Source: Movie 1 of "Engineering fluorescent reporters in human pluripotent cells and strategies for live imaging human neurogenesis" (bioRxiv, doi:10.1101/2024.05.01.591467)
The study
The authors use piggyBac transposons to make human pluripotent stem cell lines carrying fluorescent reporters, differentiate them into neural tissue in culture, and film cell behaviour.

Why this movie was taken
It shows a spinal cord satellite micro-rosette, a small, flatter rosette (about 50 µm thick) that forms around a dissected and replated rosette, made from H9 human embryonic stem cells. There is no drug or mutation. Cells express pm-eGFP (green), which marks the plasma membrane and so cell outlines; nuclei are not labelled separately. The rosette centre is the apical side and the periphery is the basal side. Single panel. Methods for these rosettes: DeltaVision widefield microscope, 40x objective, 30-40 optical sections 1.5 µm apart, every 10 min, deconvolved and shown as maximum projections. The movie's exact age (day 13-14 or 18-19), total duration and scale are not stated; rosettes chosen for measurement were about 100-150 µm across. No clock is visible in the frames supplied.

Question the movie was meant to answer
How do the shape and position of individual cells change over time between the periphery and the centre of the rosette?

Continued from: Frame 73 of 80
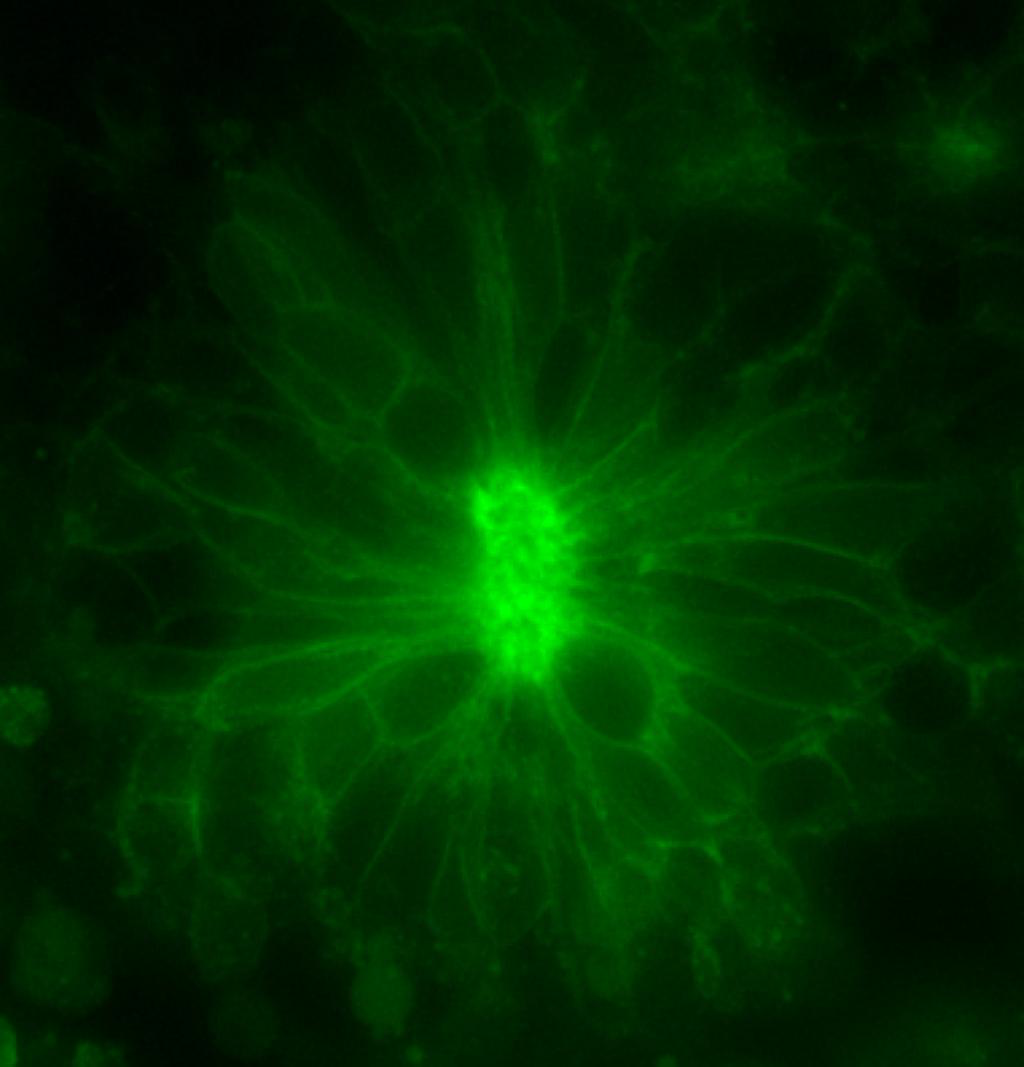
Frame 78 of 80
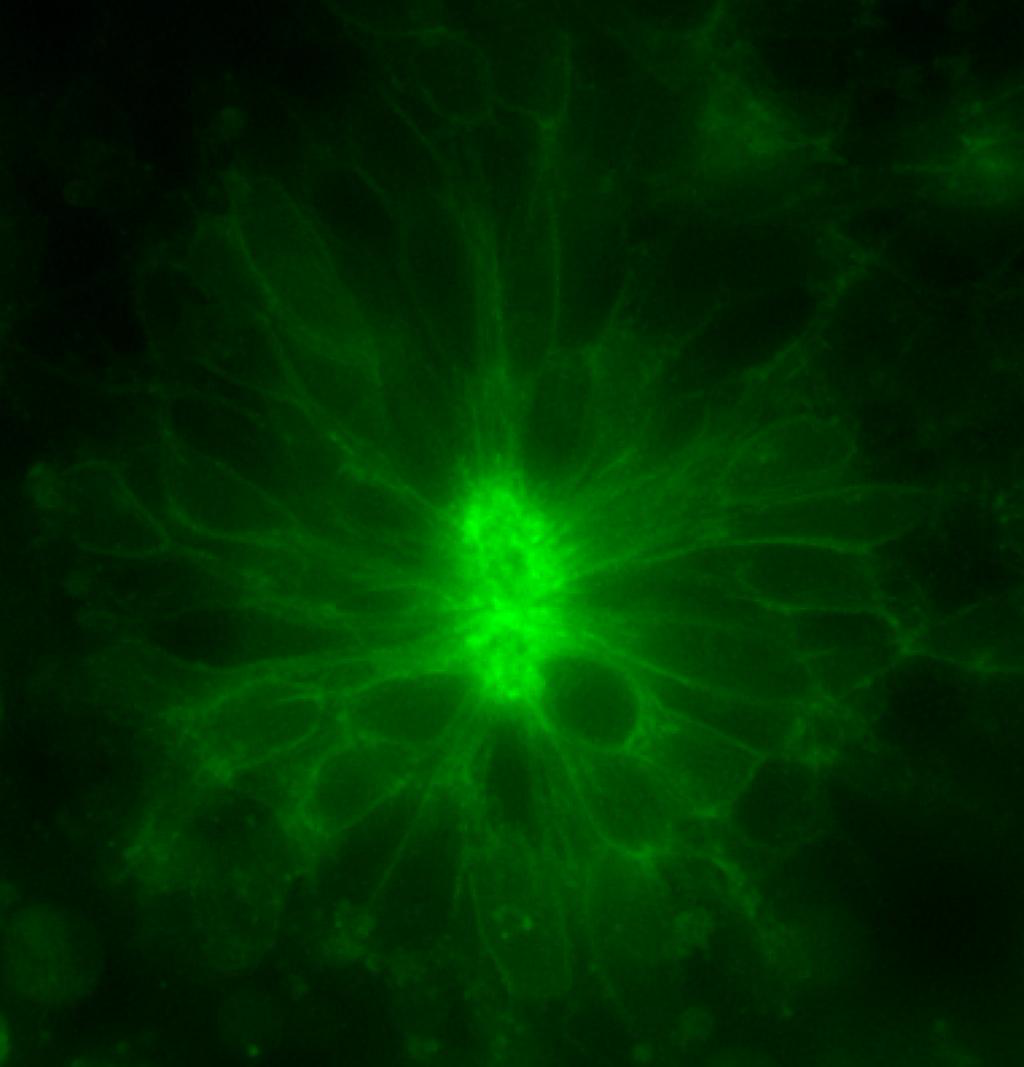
The large progenitor at the end of the core stays apical and partly rounded throughout this interval, roughly 50 minutes if the 10-minute interval applies, without completing mitotic rounding. It shortens from an oval to its roundest shape at about frame 76, then is oval again at frames 77-78, whereas the earlier mitotic cells became nearly circular. Bright pm-eGFP membrane stays clustered at its basal side, probably folded cortex, a retained process or compressed neighbours. Late G2, slow mitotic entry or confinement by neighbours could all explain this, and no furrow shows.

Its neighbour across the tip of the core does the opposite, stretching radially into a narrow lens while staying near the endfeet, probably squeezed between neighbours. Basal to it, a body is crisply circular only at frame 77 and oval again at 78, too brief to call mitosis.

The neighbour displaced by the sixth progenitor, compact and round at frame 73, stretches radially again from frame 75 and fades into slender outlines. It regains an elongated shape once the round cell has gone, so its rounding was probably compression rather than mitosis.

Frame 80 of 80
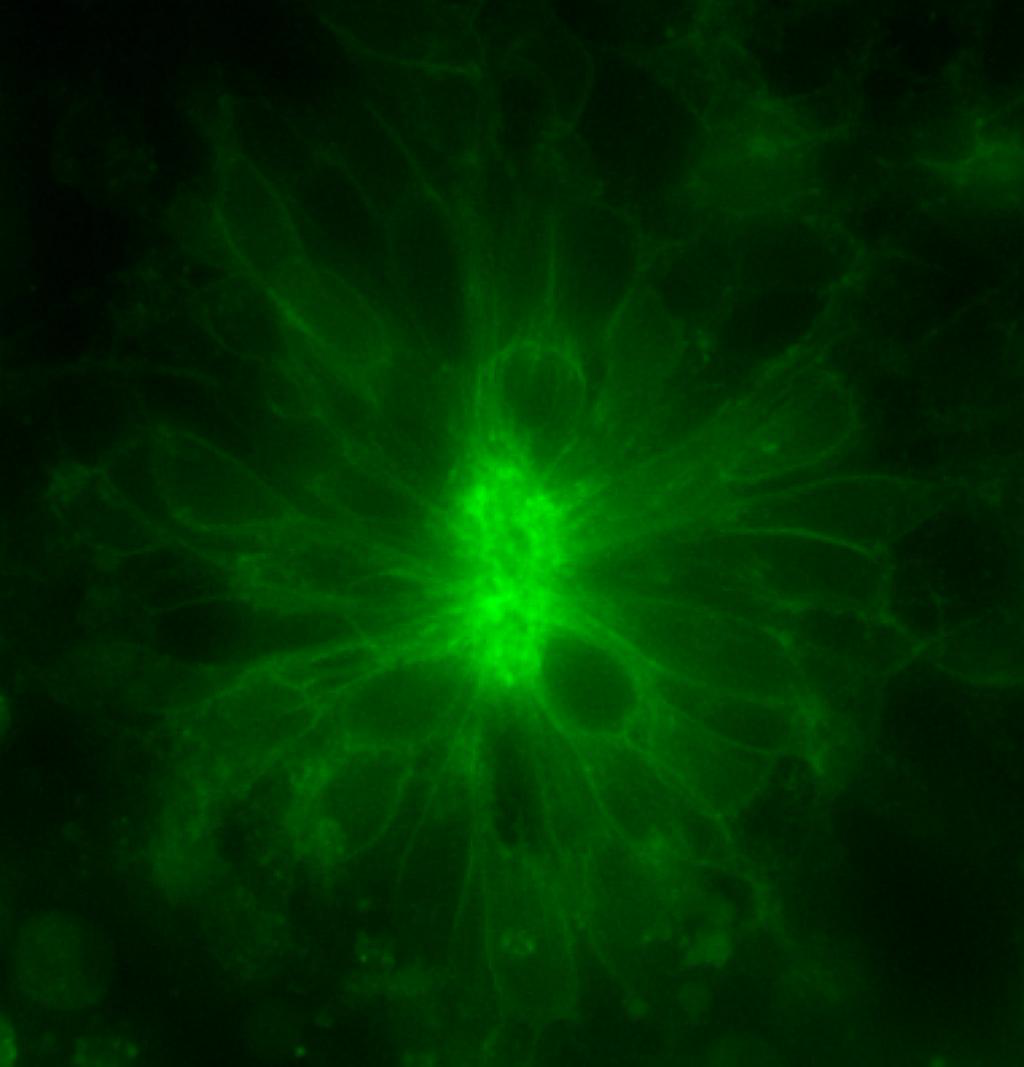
A seventh progenitor probably rounds up near the apical surface at the far end of the core as the movie ends. At frame 80 a round body sits near the endfeet, with pm-eGFP membrane capping its basal pole and strands running outward, the arrangement seen as the third cell arrived. Where it came from is uncertain. A dark, radially stretched body had lain at about this place until frame 78 and could simply have shortened and rounded there. Clear ovals further basal at frame 79 are no longer distinct at frame 80, so a fast inward move is also possible; one step is too coarse to decide.

The large progenitor at the core's other end remains oval at frames 79-80, with no furrow, so mitosis is still not shown. Across the core's tip, the lens-shaped neighbour broadens again, weakening the idea that it was leaving mitosis.

Across the movie, cells repeatedly shift inward and round up while the rosette keeps its polarity, and neighbours are bent aside and then recover. Several divisions remain inferred, and unlabelled nuclei leave the return toward the basal side largely untraced.

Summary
The rosette behaves as a small pseudostratified neuroepithelium: progenitors keep slender attachments converging on an apical core while their cell bodies shift along the radial axis. The 80 frames span about 13 hours if the 10-minute interval applies. One flask-shaped progenitor moves inward over frames 3-9, rounds up against the core (frames 10-12, about 1.5-2 h) and by frame 15 is replaced by two bodies side by side. Other progenitors round up there around frames 26-28, 40-46 (6.5-7.5 h), 49-51, 52-55 and 68-71 (11-12 h). Most of these divisions are inferred because no daughter pair is resolved. Another cell divides outside the basal periphery (frames 34-36), and a second probably does (frames 50-54). As cells round up they bend neighbouring bodies aside; afterwards rounded cells shrink or elongate among their neighbours, probably as cortical tension falls, so the radial, polarised architecture persists. Actomyosin probably powers the rounding, but the movie does not show it.

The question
The movie answers this partly. Cells are slender with a radial swelling when away from the core, shorten and widen as their bodies move inward, and become nearly circular at the apical surface. The clearest sequences are frames 5-11, 38-41, 46-50 and 66-68: the basal end stays far out, then moves inward by roughly one to one and a half mitotic cell widths within one or two frames as the body rounds. This speed fits the 5-30 minute apical runs before mitosis in zebrafish retina (PMC2791877). Frames 14-19 show division followed by loss of roundness. The outward half of the cycle is not clearly shown: daughters fade among slender outlines, and none is followed to the periphery, although a displaced neighbour does shift slightly basally (frames 48-54). Unlabelled nuclei, overlap in projection and depth changes prevent complete tracking.

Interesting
1. Rounding cells displace their neighbours. One neighbour is bent into a crescent and ends up more basal (frames 48-54), then probably returns (frames 62-66); another is bent, rounded and elongates again (frames 66-76). In mouse cortex, such pushing stores elastic energy that helps move daughters basally (PMC5931692). The shape changes are clear, the forces are not; nuclear and sparse membrane labels, with laser cuts beside a rounding cell, would test it.

2. A cell divides outside the basal periphery, without visible contact with the core (frames 30-38). It could be a basally dividing progenitor or a non-rosette neighbour. Division is fairly certain, identity is not; sparse labelling with SOX2 and apical-junction staining would help.

3. Membrane gathers as a basal cap that moves inward, trailing strands, then spreads into an even rim (frames 10-12 and 40-42; similar at 53-58). Human forebrain neuroepithelial cells retract the basal process at mitosis, whereas radial glia keep it (PMC5290330), so the cap could be a retracting or a thinned, retained process plus folded membrane. The cap is clear, its ownership less so. Mosaic membrane labelling would show whether a process survives, and ROCK or myosin inhibition would separate active contraction from compression.

